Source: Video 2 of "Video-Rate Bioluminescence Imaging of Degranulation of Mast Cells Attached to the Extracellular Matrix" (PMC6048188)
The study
The authors use RBL-2H3 cells, a rat mast-cell line, stably expressing neuropeptide Y fused to Gaussia luciferase (NPY-GLase), a reporter intended for secretory granule contents. Light is produced when the luciferase meets its substrate coelenterazine, which is in the bath and enters cells poorly, so the signal is meant to report secreted protein.

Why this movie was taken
It tests the method on a cell attached to extracellular matrix gel (Matrigel-coated glass-bottom dish); a companion movie uses plain glass. Cells were sensitized with anti-DNP IgE and given the antigen DNP-BSA (50 ng/mL) with coelenterazine at 37°C. Single panel: luminescence in cyan, described as superimposed on bright field, though the background looks almost black. 20x objective, EM-CCD camera, focus 2 µm above the cell bottom, 500 ms exposure per frame. The printed clock runs from 3:00 to 5:30 (min:s); whether its zero is antigen addition is not stated. Playback 10x. No scale bar.

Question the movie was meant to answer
Can secretion be detected from a single antigen-stimulated cell on matrix gel, and if so, when and where does luminescence appear?

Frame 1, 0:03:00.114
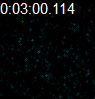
The mast cell here is primed to secrete, but at this moment it releases no reporter that can be told from background. RBL-2H3 cells hold IgE on their high-affinity receptors, FcεRI. In work on these cells generally, multivalent DNP-BSA cross-links the IgE, Lyn and Syk phosphorylate the receptor complex and its adaptors, and PLCγ makes IP3 and diacylglycerol. Store release and then calcium entry, together with PKC, drive SNARE-mediated fusion of granules with the plasma membrane.

NPY should carry the luciferase into those granules, where little coelenterazine reaches it. A fusion pore would bring enzyme and substrate together, and Gaussia luciferase needs only oxygen besides, so light should mark cargo meeting the bath, and fade as the enzyme diffuses away, inactivates or uses up local substrate. The experiment asks whether one cell attached to matrix gel, probably through integrins, gives a detectable release, and where.

So far only faint, isolated specks lie across the whole field, with no cluster or cell-shaped glow, as expected from detector noise and stray photons. The cell's outline cannot be made out, so no site can yet be assigned to it. Darkness does not mean the cell is unstimulated: receptor and calcium signalling are invisible to this reporter and may already be under way.

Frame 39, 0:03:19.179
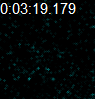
The mast cell still makes no burst in these 19 seconds, but it is not wholly dark. The faint specks turn over from one exposure to the next and none brightens into a release. Taken together, however, they fall more often within one irregular, cell-sized patch than around it, with denser clumps inside it, and further patches lie at two edges of the view. The cell therefore gives a weak, steady glow that no single exposure shows, and neighbours probably do the same.

The source of this glow is open. It could be reporter already held at the surface, a trickle of unstimulated or early release too small to resolve, or luciferase inside the cell meeting the little coelenterazine that enters. It stays far below what a large release should give, so a later burst would stand out. A protein the size of this fusion diffuses many micrometres in water within a 500 ms exposure, so the contents of one small granule could thin out below detection. Whether antigen signalling is still building toward fusion cannot be told here.

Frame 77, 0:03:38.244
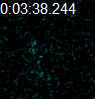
The mast cell begins to release reporter in discrete bursts. A faint cloud at 3:25.2 is followed at 3:26.2 by a compact release that disperses within a second, leaving a point of NPY-GLase that holds its place and fades until about 3:31.7. At 3:32.2 a second release comes close beside it. At 3:34.7 a third appears at a separate, more distant site, and at 3:35.7 the strongest so far erupts near the first two. By 3:38 only faint clusters remain near the sites.

The rapid rise and fall fits granules fusing, NPY-GLase meeting coelenterazine, and the enzyme then diluting into the bath. Lysis or steady leakage would more likely give a lasting glow. The breadth of each cloud suggests spreading cargo, widened by out-of-focus light, rather than the size of a fusion site. The lingering point could be cargo held in a fused granule, at the membrane or on gel. Release from two regions only a second apart shows that it is not confined to one spot, though without a cell outline the sites cannot be assigned to parts of the cell.

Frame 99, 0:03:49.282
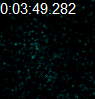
The mast cell is mostly quiet for ten seconds, its retained cargo fading, and then makes a small new release. At the site of the 3:34.7 burst a faint point stays in one place from about 3:37 to 3:46 and weakens gradually, although photon noise makes it come and go between exposures. Even fainter spots linger near the 3:26, 3:32 and 3:35.7 bursts. This fits NPY-GLase held in fused granules or on membrane or gel better than repeated fusions, since nothing new is needed to explain it.

By 3:47 the light is near background. At 3:48.3 a compact cloud appears a short distance from the fading point, spreads at 3:48.8 and is a thin haze by 3:49.3. That abrupt rise and dispersal is a fresh release, probably one or a few granules. Its nearness to the 3:34.7 burst gives some support for a preferred release region, perhaps where granules are docked or fusion machinery is concentrated.

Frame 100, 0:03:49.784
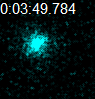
The mast cell has just made its brightest release so far, and it did so within about one 500 ms exposure. Where only a loose cluster lay half a second earlier, NPY-GLase now gives a saturated core with a ragged halo that fades outward. The core lies close to the 3:34.7 release and a short distance from the small one at 3:48.3, so this region is firing repeatedly. The region that burst at 3:35.7 shows no matching rise, so the release is local, not cell-wide.

So abrupt a rise fits a fusion pore opening wide and concentrated luciferase suddenly meeting coelenterazine. One heavily loaded granule could do this, as could several fusing together or with one another (compound exocytosis, known in mast cells); saturation prevents estimating how much was released, or by how much it exceeds the broader 3:35.7 burst. The halo is probably escaping cargo plus out-of-focus light. The compact core suggests that fusion came late in the exposure or that cargo leaves slowly. Local rupture remains possible; how the light decays will help test it.

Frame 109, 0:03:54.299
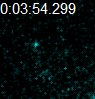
The mast cell's large release is over within about two seconds, and it separates into a fast and a slow part. Half a second after the peak, the NPY-GLase cloud is wider and much dimmer around a small bright core; by 3:51 only a thin haze surrounds that core. This is what freely diffusing luciferase should do, so most cargo left quickly, and the saturated core in the last note probably reflected fusion late in the exposure.

The small remainder stays at the release site, still visible but weaker at 3:54. It could be cargo bound to granule matrix, held in a fused granule behind a narrow pore, or caught on membrane or gel; continued small fusions there are also possible. The rapid collapse argues against prolonged leakage from a ruptured cell, though not against a brief tear that resealed.

Near 3:53 a separate glow appears at the edge of view, weakens within a second, and brightens again at 3:54.3. It is probably repeated release centred outside the field, more likely from a neighbour, since a faint steady glow marked that edge before any burst.

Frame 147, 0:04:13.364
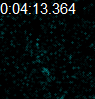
The mast cell releases cargo from several new places, and the strongest burst comes at 4:06.3 in the region that burst at 3:35.7. The first large site's retained light stays in one place and fades over roughly eight seconds, still faintly visible near 4:05, as expected if held NPY-GLase slowly escapes or loses activity. Meanwhile a modest cloud appears beside it at 3:59.8. At 4:01.3 a broader release erupts between the two regions, and more cargo appears nearby at 4:02.3, so the haze lasts about two seconds rather than one.

At 4:06.3 an intense source appears close to the 3:35.7 site, brightens and widens in the next exposure, then shrinks to a fixed point that fades over about five seconds. A small release follows farther along at 4:10.9. Most cargo again disperses within seconds while a little lingers, perhaps in granule matrix or a partly open granule.

Discrete bursts at several places fit regulated fusion better than one ruptured membrane. Sustained calcium signalling probably drives them. All lie within the faint cell-sized glow seen before release began, except perhaps the last, so one cell is likely though unproven.

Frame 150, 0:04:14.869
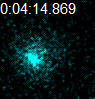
The mast cell now releases cargo from several nearby places within 1.5 seconds, ending in another large burst. At 4:13.9 a small NPY-GLase cluster appears close to the first large burst's site, away from the point still lingering from 4:06; half a second later it has shrunk to a dot, and a broad, weak haze lies beside it, near where the 4:01 release occurred. In the next exposure a saturated core with a wide halo erupts between the small release and the lingering point, on neither of them.

The small burst is probably one or a few granules fusing. The haze could be its spreading cargo, but its offset also allows another weak or out-of-focus release. It is not centred on the later core, so it gives little support for leakage through a narrow pore before the burst. The irregular, elongated core may mean adjacent or compound fusions, though saturation hides the detail.

Such close timing could reflect a shared calcium rise, or chance as release becomes more frequent. Separate sites argue further against a single membrane tear.

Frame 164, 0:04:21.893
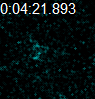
The mast cell follows its large burst with further releases at neighbouring sites, so this event lasts about five seconds rather than one. By 4:15.9 the saturated core has fallen to a small source where it erupted, and new NPY-GLase appears at and around the first large burst's site, brightest there at 4:16.4. Granules in that region have therefore fused again within about a second of the burst beside it, unless glare hid an earlier start.

The cloud does not simply fade. A haze brightens again near the burst's core at 4:17.4, and by 4:18.4 two compact points remain, one at each site, barely moving. At 4:19.9 a strong, broad release erupts between them, and within a second it too has thinned, leaving weak, ragged light at both points by 4:21.9.

The fixed positions favour cargo held in fused granules or on membrane or gel over luciferase free in the bath. Fresh bursts between and beside retained points suggest a cluster of release-ready granules, with fusion perhaps spreading between neighbours or driven by a sustained calcium rise; this reporter cannot tell which.

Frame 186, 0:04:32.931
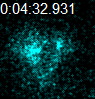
The mast cell falls nearly silent for over ten seconds, then releases cargo from three places within half a second. The NPY-GLase held at the two earlier points fades gradually and is barely above background by 4:30.9, as slow escape or inactivation would predict. At the edge of view an abrupt glow at 4:26.9 shrinks to a small point, probably release centred outside the field, perhaps from a neighbour.

At 4:32.4 two sources appear together: a compact one between the 3:49.8 and 4:14.9 sites, and a weaker, elongated one toward the region that burst at 4:06. By 4:32.9 the first has broadened and brightened, a third, compact source has appeared well to its side, and haze with weaker points joins all three along a curve. Little light remained half a second before the first two, so this is almost certainly fresh fusion. Much of the curve marks the second source spreading, so it need not trace the cell's margin.

Near-simultaneous release at separated sites strengthens the case for a shared calcium rise, though chance remains possible.

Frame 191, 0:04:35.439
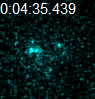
The mast cell releases still more cargo at the main site before the event collapses. At 4:33.4 the NPY-GLase source there grows into a broad, saturated mass, which means further granules fused or an already open granule emptied faster. Half a second later only a compact core remains in a wide, thin haze, as expected once supply drops and luciferase diffuses away.

As the glare clears, the core becomes elongated and by 4:34.9 separates into two neighbouring points, still present at 4:35.4 with a fainter one beside them. This favours several adjacent fusions, or linked granules in compound exocytosis, over one granule, with some cargo held at each spot. The side source did not share the 4:33.4 surge: it shrank to a point. At 4:33.9 a patchy cloud forms again beside that point, probably a second small release, and then disperses while the point stays. The sites therefore empty on their own schedules, even if one calcium rise triggered all of them. The curve has mostly dissolved, leaving a weak cluster where the elongated source lay.

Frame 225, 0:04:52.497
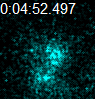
The mast cell fires at its first large burst's site, falls quiet for about eleven seconds, then releases cargo in a sequence that moves across a wide region. At 4:38.5 a large NPY-GLase burst covers that site, next to the points retained from 4:33; 2.5 seconds later only a row of points remains, two close to spots that held cargo before, and these fade by 4:47. Repeat bursts within about five seconds suggest a local store of fusion-ready granules.

At 4:50.0 a faint cloud forms near the 4:14.9 site and grows by 4:51.0 into a strong, elongated source. As it disperses, light appears successively farther toward the 4:32.9 side site, at 4:51.5 and 4:52.0, and again in the region that burst at 4:06. By 4:52.5 two broad, patchy clouds joined by haze lie at those last two places. Each step brightens a new spot, so fusion is spreading or being triggered in turn, not one cloud drifting. A travelling calcium signal or granule-to-granule spread could do this; neither is reported here.

From 4:43.5 to about 4:50 an edge glow brightens repeatedly, probably a neighbour's release.

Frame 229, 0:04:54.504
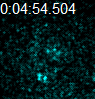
The mast cell's wide release ends quickly, and most of its cargo disperses within about a second. The two clouds are still strong at 4:53.0, with haze reaching farther around them, which fits spreading NPY-GLase, perhaps with some continued release. By 4:53.5 both have collapsed.

They leave different remnants. The smaller cloud, in the region that burst at 4:06, resolves into two compact, neighbouring points, so it probably came from at least two fusion sites near the focal plane. The larger leaves only fainter, scattered spots, so dispersed small fusions or out-of-focus release remain possible there.

Of the paired points, one dims at 4:54.0 and recovers half a second later while its neighbour holds. That could be a small new fusion or a pore reopening, but photon noise could do the same. Their persistence again suggests cargo held in fused granules or on membrane or gel.

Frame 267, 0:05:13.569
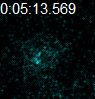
The mast cell makes two more modest releases, goes quiet for about fourteen seconds, then begins a weak but sustained one. At 4:55.0 NPY-GLase brightens near the first large burst's site, and at 4:57.0 a broad, diffuse cloud appears close by and is mostly gone half a second later. The paired points fade in place, one by about 4:59 and the other by about 5:04; its return for one exposure at 5:07 is within photon flicker. The diffuse light across the field also falls by 5:10, as expected when luciferase dilutes, inactivates or runs short of local substrate.

At 5:11.6 a compact glow appears near the site that burst at 4:14.9 and 4:51. It widens at 5:12.1 and then stays at a similar, low brightness to 5:13.6, by which time small cores show within it. Free luciferase should have dispersed within a second or so, so cargo is probably being supplied throughout, by successive small fusions or a partly open granule.

Near the edge of view, pulses from 4:57 to 5:00 and patchy light afterwards are probably a neighbour's release.

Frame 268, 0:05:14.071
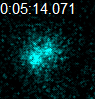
The mast cell turns the weak release of the last two seconds into a strong one and adds a second release site beside it. Where the small cores lay, at the site that burst at 4:14.9, NPY-GLase now gives a broad, saturated mass. A smaller, patchy source appears a short distance away, where only faint specks stood, and haze joins the two.

Diffusion alone would have dimmed the first cloud, so new cargo must have met coelenterazine. Either more granules fused there or already fused granules opened wider; the weak glow beforehand is compatible with either. The second source, with its own bright centre, is probably separate fusion rather than drifting cargo. Near-simultaneous release at neighbouring sites again fits a shared calcium rise, though local spread of fusion from granule to granule could also explain it.

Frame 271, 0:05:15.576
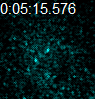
The mast cell's paired release ends within about 1.5 seconds, leaving a little cargo at each of two places. At 5:14.6 the NPY-GLase cloud is wider, patchier and dimmer, as diffusion would predict, although its slightly slow fall could include some last emptying. By 5:15.1 it has thinned to haze, with an elongated core at the larger site and a small point at the other. Half a second later one compact point marks each site, almost exactly where each source was brightest.

This strengthens the case that the second source was separate fusion, since drifting cargo would not be expected to leave a fixed remnant. The elongated core could mean adjacent fusions that emptied unequally, but one frame cannot show this. The remnants again fit cargo held in fused granules or on membrane or gel. A faint grouping some distance away is too weak to call another release.

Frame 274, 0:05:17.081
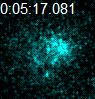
The mast cell starts another burst beside the paired sites and feeds it for at least two exposures, its release spreading across neighbouring places. A small NPY-GLase cluster with haze appears at 5:16.1 where the last note saw a faint grouping; it lies in the region that burst at 4:06 and held the paired points after 4:53, so it is a real release site firing again. Weak haze also lies just beyond one of the two remnants, and by 5:16.6 a broad, saturated mass has erupted there, near the side site of 4:32.9 and the larger cloud of 4:52.5.

Half a second later the brightest core sits to one side of that mass, whose earlier centre has broken into patches, and a small double spot has appeared nearby. Diffusion would spread and dim a cloud, not re-form a saturated core off-centre, so a second, adjacent fusion probably followed the first. Fusion passing between neighbouring granules, or a shared calcium rise, could explain this. One older remnant holds its place while the other loosens and fades, so retained cargo leaves at different rates.

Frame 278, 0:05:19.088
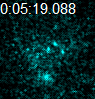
The mast cell drives the growing burst to its brightest and broadest peak in the movie, empties it within a second, then releases again from another established site. At 5:17.6 NPY-GLase saturates a broad area around the off-centre core, supporting a second fusion there, joined by more granules or by wider opening of fused ones. Half a second later only patchy haze remains.

As the haze disperses, three compact points emerge and persist to 5:19.1. One lies where the 5:16.6 mass was centred, one at the core of 5:17.1 and 5:17.6, and one at the companion site's older remnant. Each marks a place where a separate source had been brightest, so these are probably distinct fusion sites rather than fragments of a spreading cloud. Cargo seems to linger at each, in fused granules or on membrane or gel.

Some distance away, the site of the former paired points, which held a compact point throughout the burst, elongates at 5:18.6, then brightens into a core with its own halo, slightly to one side. That fits a neighbouring granule fusing, although further opening of the first is possible. Releasable cargo is not yet exhausted.

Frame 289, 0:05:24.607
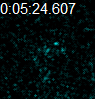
The mast cell makes no new large release over these 5.5 seconds, and the newest burst empties quickly. Its saturated core and halo are largely gone by 5:20.1, leaving an elongated source. Diffuse light across the field falls over the next two to three seconds as NPY-GLase dilutes, inactivates or exhausts local substrate, while all three older remnants keep their positions and remain detectable at 5:24.6, though weaker overall. This separation of a fast, free fraction from a slow, fixed one again suggests cargo held in fused granules or on membrane or gel.

The remnants blink independently: one nearly vanishes at 5:20.1 and is bright a second later, while another is lost at 5:21.6 and returns. Flickering pores could do this, but so could few photons per exposure. The site of the 5:19.1 burst brightens at 5:21.6 into a compact, elongated source and again at 5:23.1, fading between. That may be small neighbouring fusions, but such brief rises are not clearly beyond this flicker.

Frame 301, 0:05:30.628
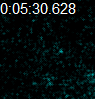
The mast cell makes no new burst in view, and the movie ends as its retained cargo fades. The three older NPY-GLase remnants weaken, and after about 5:27.6 they are hard to see in single exposures, but light still gathers at the same three places to the last frames; a point at 5:30.6 lies on one of them. The site of the 5:19.1 burst brightens for one frame at 5:25.6 and stays as a loose cluster to the end. Remnants lasting some twelve seconds, with a decay time of roughly eight to ten, fit slow escape or inactivation of held luciferase. Patchy light at the field's edge waxes and wanes, probably from release outside the view, perhaps by a neighbour.

Secretion attributed to this gel-attached cell is therefore detectable, as abrupt local bursts from about 3:26, often recurring in preferred regions. This last quiet stretch cannot show that secretion has stopped, since some earlier lulls were slightly longer and ended in bursts. Whether every site belongs to one cell, and whether calcium set the timing, remain untested here.

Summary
In antigen-stimulated RBL-2H3 cells, cross-linked IgE receptors are known to raise calcium and drive granule fusion. NPY-GLase should glow when fusion brings it to coelenterazine in the bath. Until about 3:25 the cell made no burst, giving only a faint, steady, cell-sized glow that appears when many exposures are combined. Discrete releases followed at 3:26.2, 3:32.2, 3:34.7 and, strongest of these, 3:35.7. A brighter, saturated burst came at 3:49.8, others at 4:01.3, 4:06.3, 4:14.9 and 4:19.9. At 4:32.4 to 4:32.9 three separate places released almost together, followed by a surge at 4:33.4 and a burst at 4:38.5. From 4:50.0 to 4:53.0 release moved across a wide region. After smaller releases at 4:55 to 4:57, a weak, sustained one from 5:11.6 led to bursts at 5:14.1, 5:16.6 and, brightest and broadest, 5:17.6, with another at 5:19.1. Most of the light usually dispersed within one to two seconds, while compact points faded over roughly five to ten. No new large burst followed by 5:30.6. Secretion therefore came as local, intermittent pulses, more like regulated fusion than steady leakage or one membrane tear.

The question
The movie answers partly. Luminescence fitting secretion is clearly detectable: exposures before 3:25 show no burst, whereas 3:26.2, 3:49.8, 4:14.9, 5:14.1 and 5:17.6 show abrupt local ones. Timing within the clock is clear, with release from about 3:25 and saturated bursts from 3:35.7, but delay after antigen is unknown because the clock's zero is not stated. For location, bursts recur in a few regions, and these coincide with the denser parts of the faint glow present before any burst. One cell is therefore likely, with separate edge light probably from neighbours, but no outline assigns sites to an edge or underside. There is no unstimulated control, so dependence on antigen is untested. The companion cell on glass also shows abrupt bursts that disperse and leave fixed points, so neither feature requires gel; one cell on each surface cannot show what gel changes in rate.

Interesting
1. Light lingers at fixed points after bursts (3:27–3:31, 3:50–4:05, 5:19–5:30). Cargo may stay in fused granules or stick to membrane or gel. I am fairly sure of the persistence, unsure of the cause; in HeLa cells a luciferase fusion bound at the surface also gave fixed spots that faded within a minute (PMC3182179). A pH-sensitive granule marker with a bath dye, compared on glass and gel, could separate these.

2. Bursts recur or spread locally (4:15–4:20, 4:33–4:38, 5:16–5:18). This could mean clustered docked granules or compound exocytosis. I am moderately confident in the clustering, less so in the mechanism. Testing site positions against random placement, then fast TIRF or electron microscopy of granule membranes, would help.

3. Separate sites sometimes release nearly together (4:32.4, 5:14.1) or in sequence (4:50–4:53), with quiet spells of over ten seconds between. Antigen-driven calcium oscillations, a hallmark of this cell line (PMC4133723), could coordinate them, but chance is possible, so confidence is low. Simultaneous calcium imaging with a cell outline, plus calcium buffering, could test this.

